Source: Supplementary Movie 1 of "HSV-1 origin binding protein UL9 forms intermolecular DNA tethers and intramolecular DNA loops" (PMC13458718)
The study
The authors use single-molecule methods on purified components, with no cells, to test how UL9, the origin-binding protein of herpes simplex virus type 1 (HSV-1), interacts with DNA and whether it changes the DNA's shape.

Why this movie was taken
It follows individual long DNA molecules over time by TIRF microscopy. The DNA, cos6 (47.6 kb, about one third of the HSV-1 genome, with one oriS origin), is attached by both ends to a passivated glass surface and stained with SYTOX orange, so brightness reports the amount of DNA at each position. UL9 itself does not appear to be shown as a separate colour. The fire colour scale runs from black (lowest intensity) to white (highest). After a title card, the file shows DNA in the absence or presence of 4 nM UL9; the UL9 part is labelled "DNA + UL9". Grey arrows were added by the authors. Recorded at 100 ms per frame; the printed clock is min:sec of the original recording. No scale bar is visible in the frames supplied.

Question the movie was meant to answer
How is the DNA signal distributed along a tethered molecule without and with UL9, and does it change over time?

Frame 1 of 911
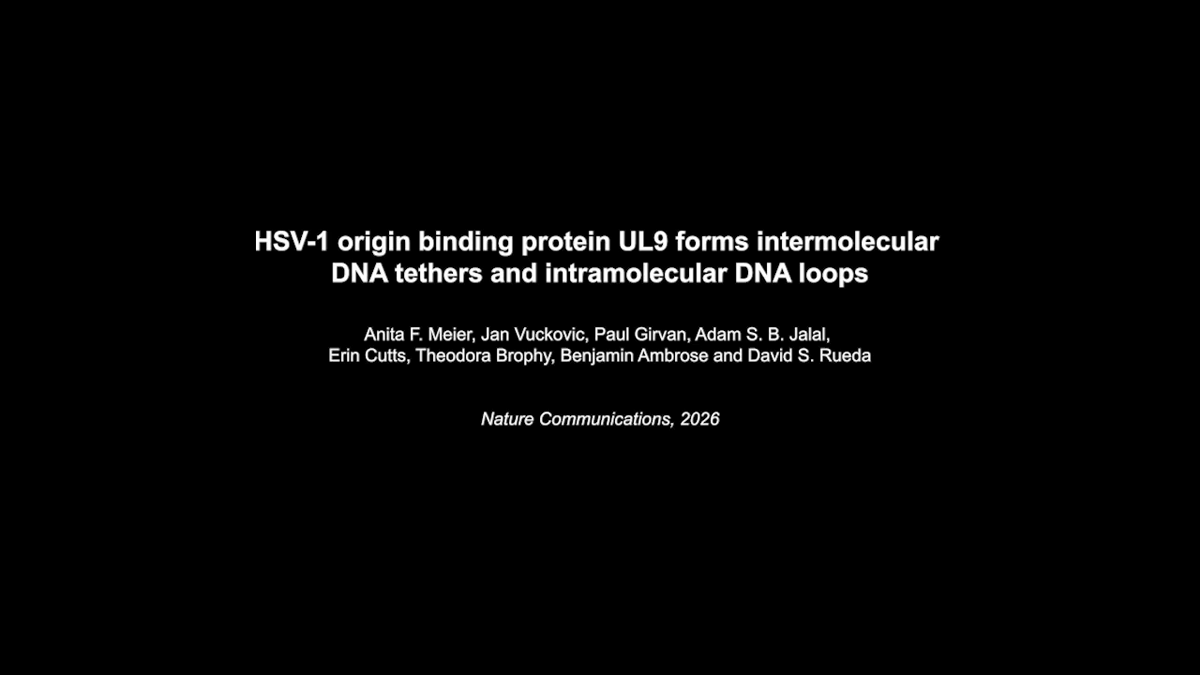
The system is one long viral DNA molecule and the protein that starts its replication. UL9 is known from other work as a dimeric superfamily 2 helicase. Its C-terminal domain recognises short sequence boxes in the HSV-1 origins, and its N-terminal motor uses ATP to help open DNA, together with the single-strand binding protein ICP8. Cos6 carries one oriS within 47.6 kb, so most of the molecule is non-origin DNA, and any UL9 acting there would be binding outside its specific sites.

As B-form DNA, cos6 would be about 16 µm long, and SYTOX orange, an intercalator, lengthens it somewhat. Held at both ends with slack, bare DNA should writhe thermally, with dye signal spread fairly evenly along it when averaged over time. If UL9 bridges distant segments, DNA should gather into a local bright focus while the rest has less slack and fluctuates less. A focus alone would not separate a loop from another form of compaction, or show that it sits at oriS, because UL9 is not seen directly.

No DNA is visible yet, only the title card. It states the authors' conclusion, intermolecular tethers and intramolecular loops, which the movie has still to support; single tethered molecules bear mainly on the loops.

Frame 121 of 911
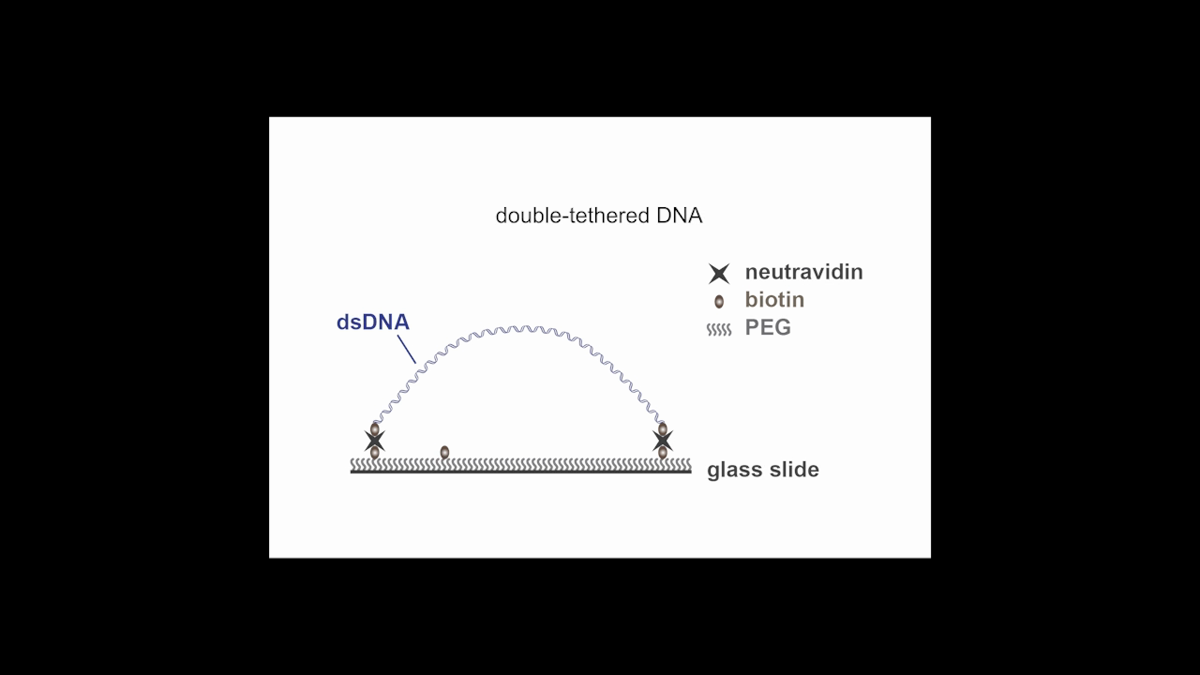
The DNA is shown here only as a drawing, so this interval adds the design of the experiment and no behaviour yet. Each end of the double-stranded DNA carries biotin and is held by neutravidin to biotin on the PEG layer, which keeps DNA and protein from sticking to the glass. Biotin-neutravidin bonds last far longer than such recordings, so the end-to-end distance should stay fixed and any gathering of DNA must draw on the molecule's own slack, drawn as an arch. That slack is what would let distant segments meet and be bridged.

The attachment also matters for twist. A single biotin per end, as drawn, would probably let the DNA swivel. In other work, DNA held by several biotins at both ends could not, and SYTOX orange intercalation then supercoiled it into bright, mobile plectonemes without any looping protein. The UL9-free DNA is therefore the essential control.

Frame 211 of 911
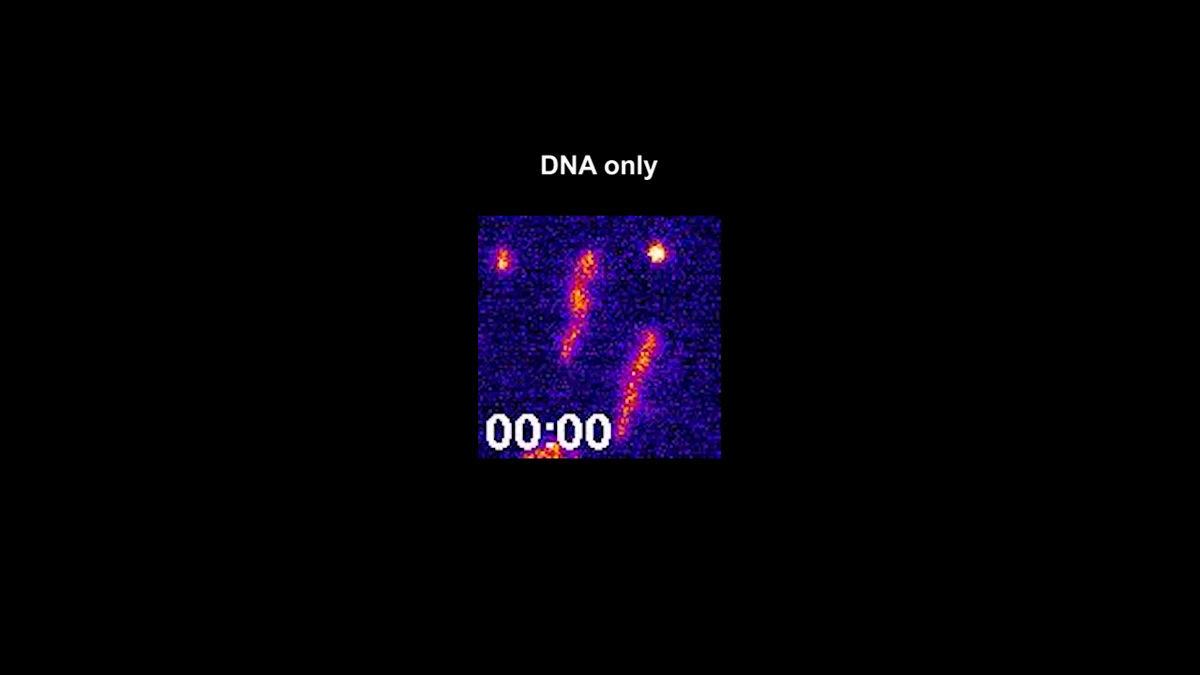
Without UL9, two cos6 molecules lie extended with dye signal along their whole length, as expected for DNA that nothing is gathering into a cluster. A single image does not show which ends are anchored, and flow or chance could extend a molecule held at only one end. The signal is not perfectly even: one molecule is slightly bent, with a brighter patch near its middle, while its neighbour is straighter and more uniform. Slack DNA this long probably rearranges over tenths of a second to seconds, so a 100 ms exposure would only partly average its writhing and could catch a passing local excess. DNA height within the thin TIRF field could also alter its brightness. A supercoiled plectoneme is not excluded; whether the patch moves or fades will be informative.

Two compact spots, one very bright, are probably DNA held by one end or with both ends anchored close together, though dye-binding debris is possible. Brightness and compactness alone therefore do not indicate UL9. This is clock zero, so no dynamics can be judged yet.

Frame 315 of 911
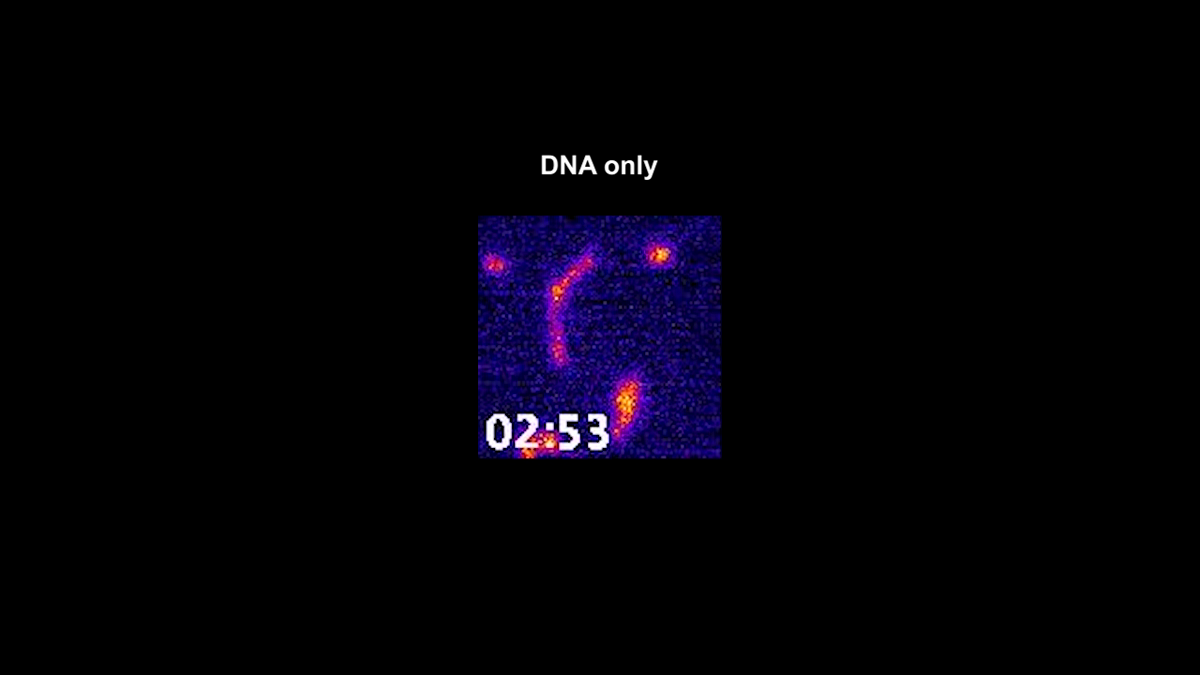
Without UL9, the DNA rearranges within seconds, probably by thermal motion, and no bright patch holds its shape. The upper molecule keeps both ends nearly fixed while its middle bends differently in each image. Its excess of DNA is not a slowly drifting patch: images about three seconds apart already show almost unrelated departures from its average distribution. It nevertheless lies most often in the third nearest the upper anchor, and it briefly forms a tight focus there at about 0:36–0:40 and again at 2:00, with other concentrations at 1:26 and, at 2:53, at the bend. Moving slack explains this best. DNA beside an anchor is also held close to the glass and moves less, which would favour signal there, and a mobile plectoneme remains possible.

The lower molecule's lower end stays put while the other swings. It coils into a bright mass at 0:46, reaches far out with a faint, blurred tip at 1:26, coils again at 1:53 and is short and bright at 2:53, so it is held at one end, with the loose part moving quickly or leaving the TIRF field. Bare DNA can therefore make a compact focus, even repeatedly near the same anchor. A UL9-dependent focus must persist from image to image. The overall dimming is probably bleaching or dye loss.

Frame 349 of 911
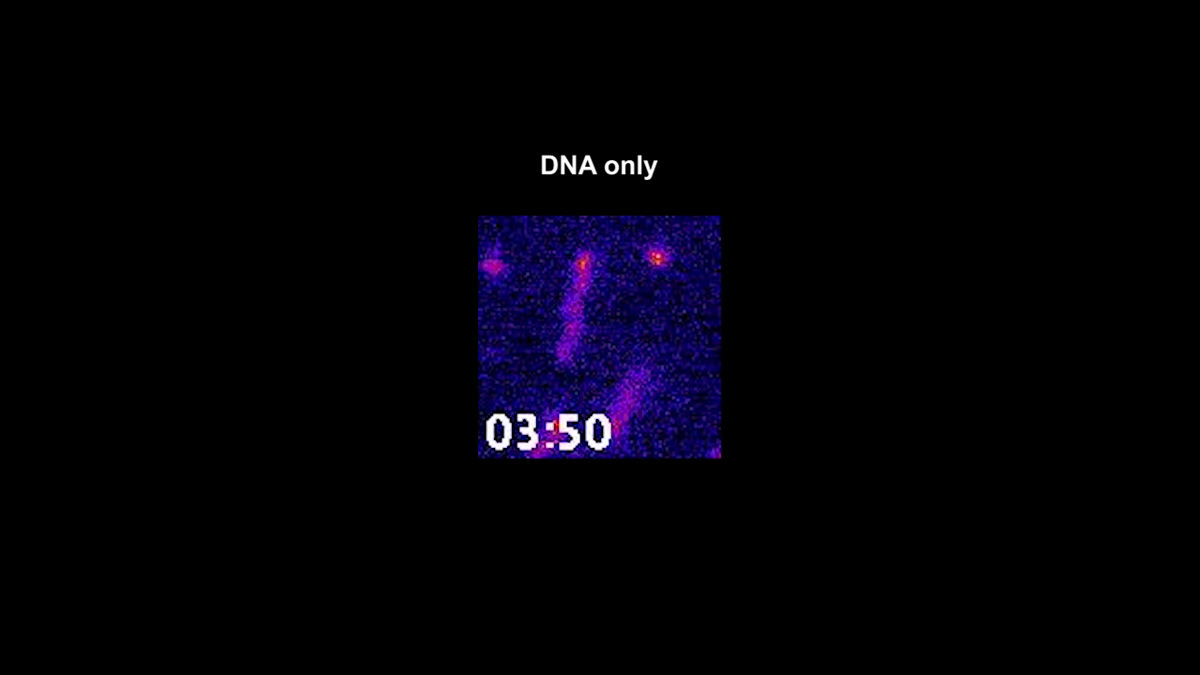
Without UL9, cos6 still forms no lasting contacts, either within a molecule or between neighbours. The loose end of the lower DNA gives the clearest test. It fades to a haze beside its anchor at 3:10, probably because most of it lifted out of the TIRF field, swings away at 3:20, then lies across the lower end of the upper molecule at 3:23 with a bright overlap. By 3:26 the two are separate, and the free end later curls up and stretches out again. The overlap may be only in projection, but if they touched, nothing held them for more than a few seconds. This is a useful baseline for the claimed intermolecular tethers.

In the doubly held molecule, the dye-rich region shifts from the lower half at 3:03 to the upper half at 3:10, lies in the lower half with a dimmer stretch above it at 3:43, and is spread along the molecule by 3:50. That favours travelling slack over a fixed loop, with a mobile plectoneme still possible. The isolated spots dim too, so the fading is probably bleaching or dye loss rather than DNA leaving.

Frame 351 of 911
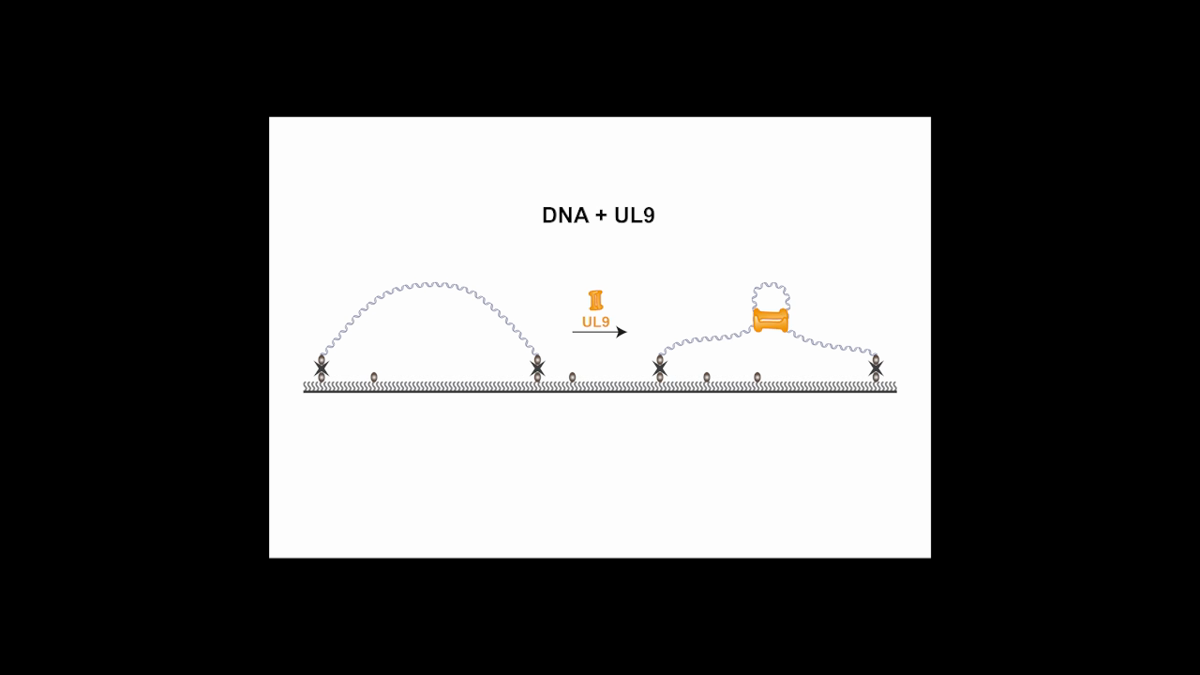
UL9's proposed action appears here only as a drawing, so no protein-dependent behaviour has been seen yet. In the model, UL9 clamps two distant segments of one doubly anchored DNA, and the slack between them becomes a loop. The protein at the loop base is drawn larger than the free one, probably meaning that UL9 units associate to bridge the segments; in other work, cryo-EM caught two UL9 dimers together on oriS DNA, at low resolution (PMC12543377). The drawing gives no oriS position and no ATP requirement.

The model makes testable predictions. A loop of several kilobases would coil into a spot near the optical resolution limit, so it should look like a bright focus rather than a ring. With fixed anchors, the arms should lose dye signal, straighten and fluctuate less. The focus should also stay in one place from image to image, unlike the bare DNA's patches, which changed within seconds, and its position matters: bare DNA already favoured the region beside one anchor, so a steady focus away from the anchors would be more telling. Supercoiling or UL9 clustering could look similar, whereas extensive unwinding should probably lower SYTOX orange signal locally.

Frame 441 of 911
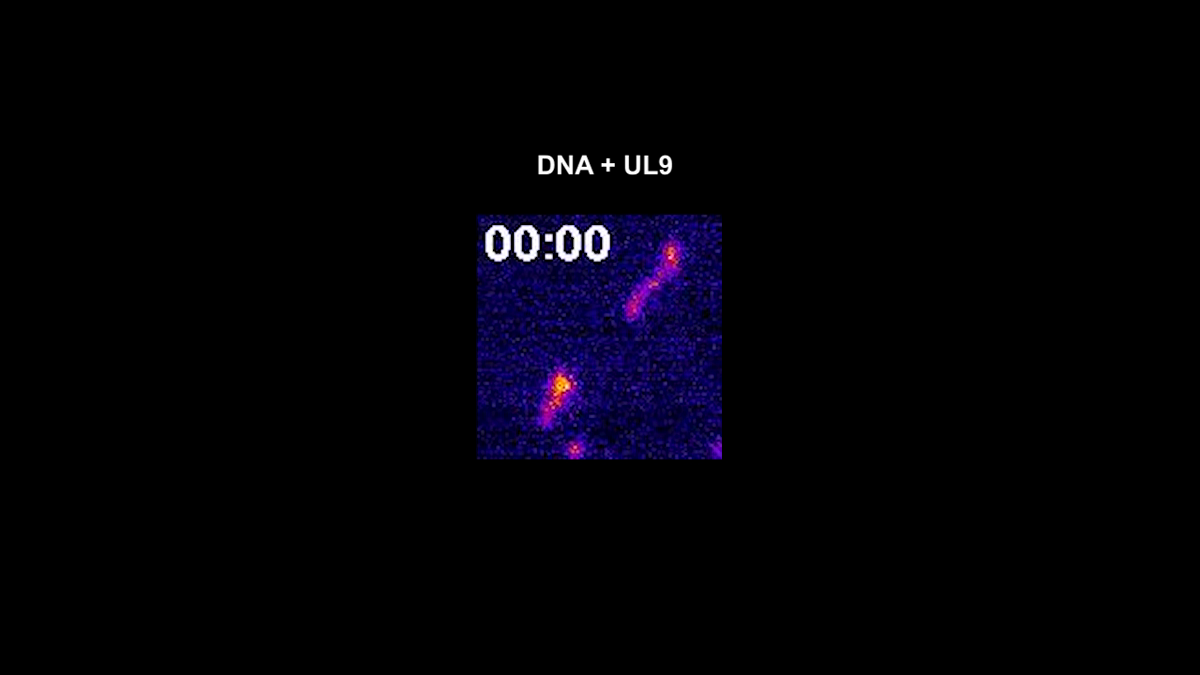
With UL9 present, both cos6 molecules in view carry uneven DNA, but this is clock zero, so it cannot yet be said whether protein is holding it there. The lower molecule has most of its dye signal in a bright mass near one end, with a dimmer tail leading away. The upper one is extended and slightly bent, with a modest excess at one end and weaker signal along the rest.

A UL9-bridged loop off-centre would look like the lower molecule, with the tail as an arm that gave up its slack. A coiled free end would look the same, as bare DNA did earlier, and a single frame does not show which ends are anchored. These are different molecules from the control, so there is no before-and-after comparison, and we are not told how long UL9 had been present. What matters now is whether each excess stays at the same place while the rest of the molecule fluctuates.

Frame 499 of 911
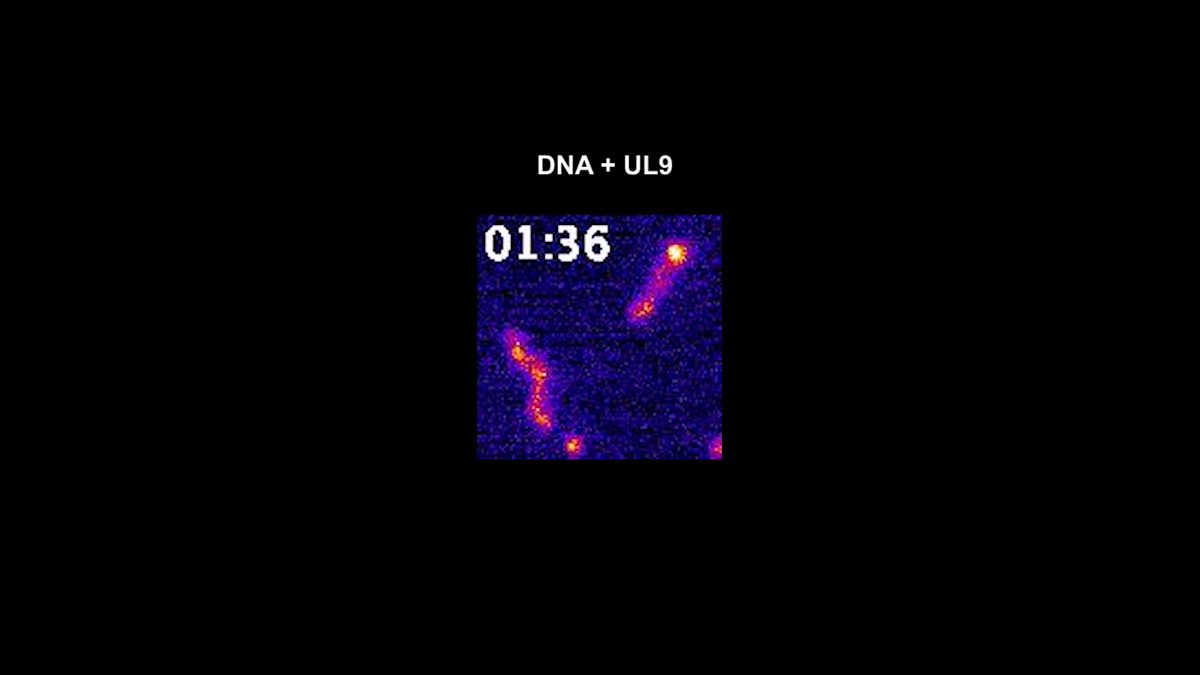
With UL9 present, the doubly held cos6 molecule moves its slack about much as bare DNA did. Its ends stay nearly in place while the DNA excess favours the upper end at 0:16, evens out by 0:33, returns at 0:46, fills the bend at 1:06 and lies in the lower half at 1:16. A tight spot appears near the upper anchor at 1:26, is gone at 1:30, and is bright again at 1:36, when the rest is straighter and dimmer. A UL9-bridged loop drawing in slack could look like this, but bare DNA made an equally concentrated spot beside its anchor, so nothing here yet needs UL9.

The lower molecule's initial bright mass was not a stable loop. By 0:06 it had opened into a faint, swinging strand, and it re-coils and reaches out repeatedly, becoming a haze at 1:13, coiled at 1:20 and far extended at 1:36. Its lower end stays put throughout, so it is held at one end and not lastingly compacted. The upper molecule's signal has roughly doubled since 0:00, and the isolated spot has brightened too, perhaps through continued dye binding.

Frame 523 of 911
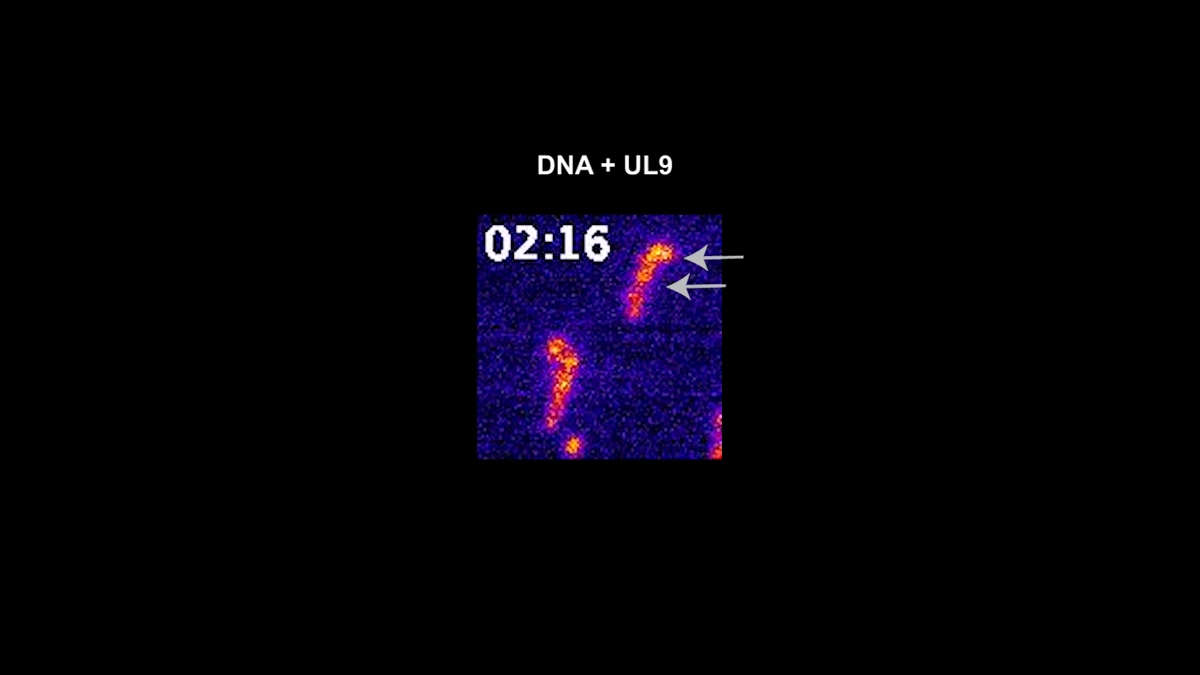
With UL9 present, the lower DNA's free end is caught on the surface. It coils into a very bright, compact mass beside its anchor at 2:00; by 2:03 it is extended again with a focus at its far end, and that end then stays nearly in place through 2:16. The loose biotin end probably bound neutravidin, since free biotin sites cannot hold it. The focus there comes and goes, present at 2:03 and 2:10 but weak at 2:06, so UL9-held compaction at the end is possible but not needed; the bare DNA's free end also coiled.

The upper, doubly held DNA loses its tight focus by 1:40, so the spot at 1:36 was not a stable loop. An excess keeps returning near the upper anchor, beside the authors' upper arrow, notably at 2:00, 2:10 and 2:13, and spreads along the molecule at 1:53 and 2:16. At 2:10 a second concentration lies in the lower half. Short-lived UL9 bridges would fit, but bare DNA favoured the region beside one anchor just as often, so slack or a mobile plectoneme explains this equally well.

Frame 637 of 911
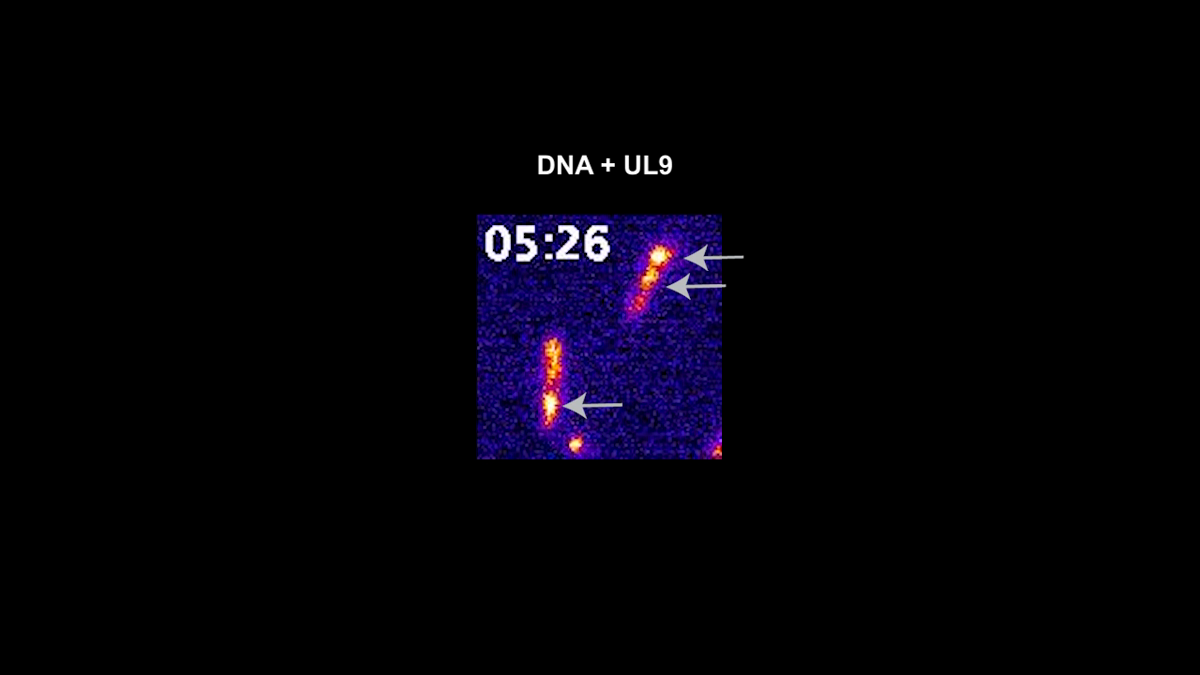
With UL9 present, the lower DNA, now held at both ends, begins to carry a focus that lasts. From about 3:45 to 4:55 it usually concentrates DNA beside its upper anchor, though the excess loosens at times, for example at 4:10. A concentration near the lower anchor then appears at 4:56, is absent at 5:03 and 5:06, and from about 5:13 is present in every image through 5:26, at the authors' new arrow. It lies about three quarters of the way toward the lower anchor, a place where bare DNA rarely gathered. Its sideways motion is less than half that of the same stretch before, which fits slack drawn into a UL9-bridged loop. The upper end keeps a weaker excess, so DNA has redistributed between sites, and no single fixed loop explains the whole interval.

The upper DNA keeps concentrating beside its upper anchor, strongly from 3:03 to 3:23, spread out at 3:53, and back at 4:33, 4:53 and 5:26. In its frequency, sharpness and change between images this is close to what the bare molecule did beside its own anchor. UL9 bridges that form and release would fit, but this excess alone is not evidence for them.

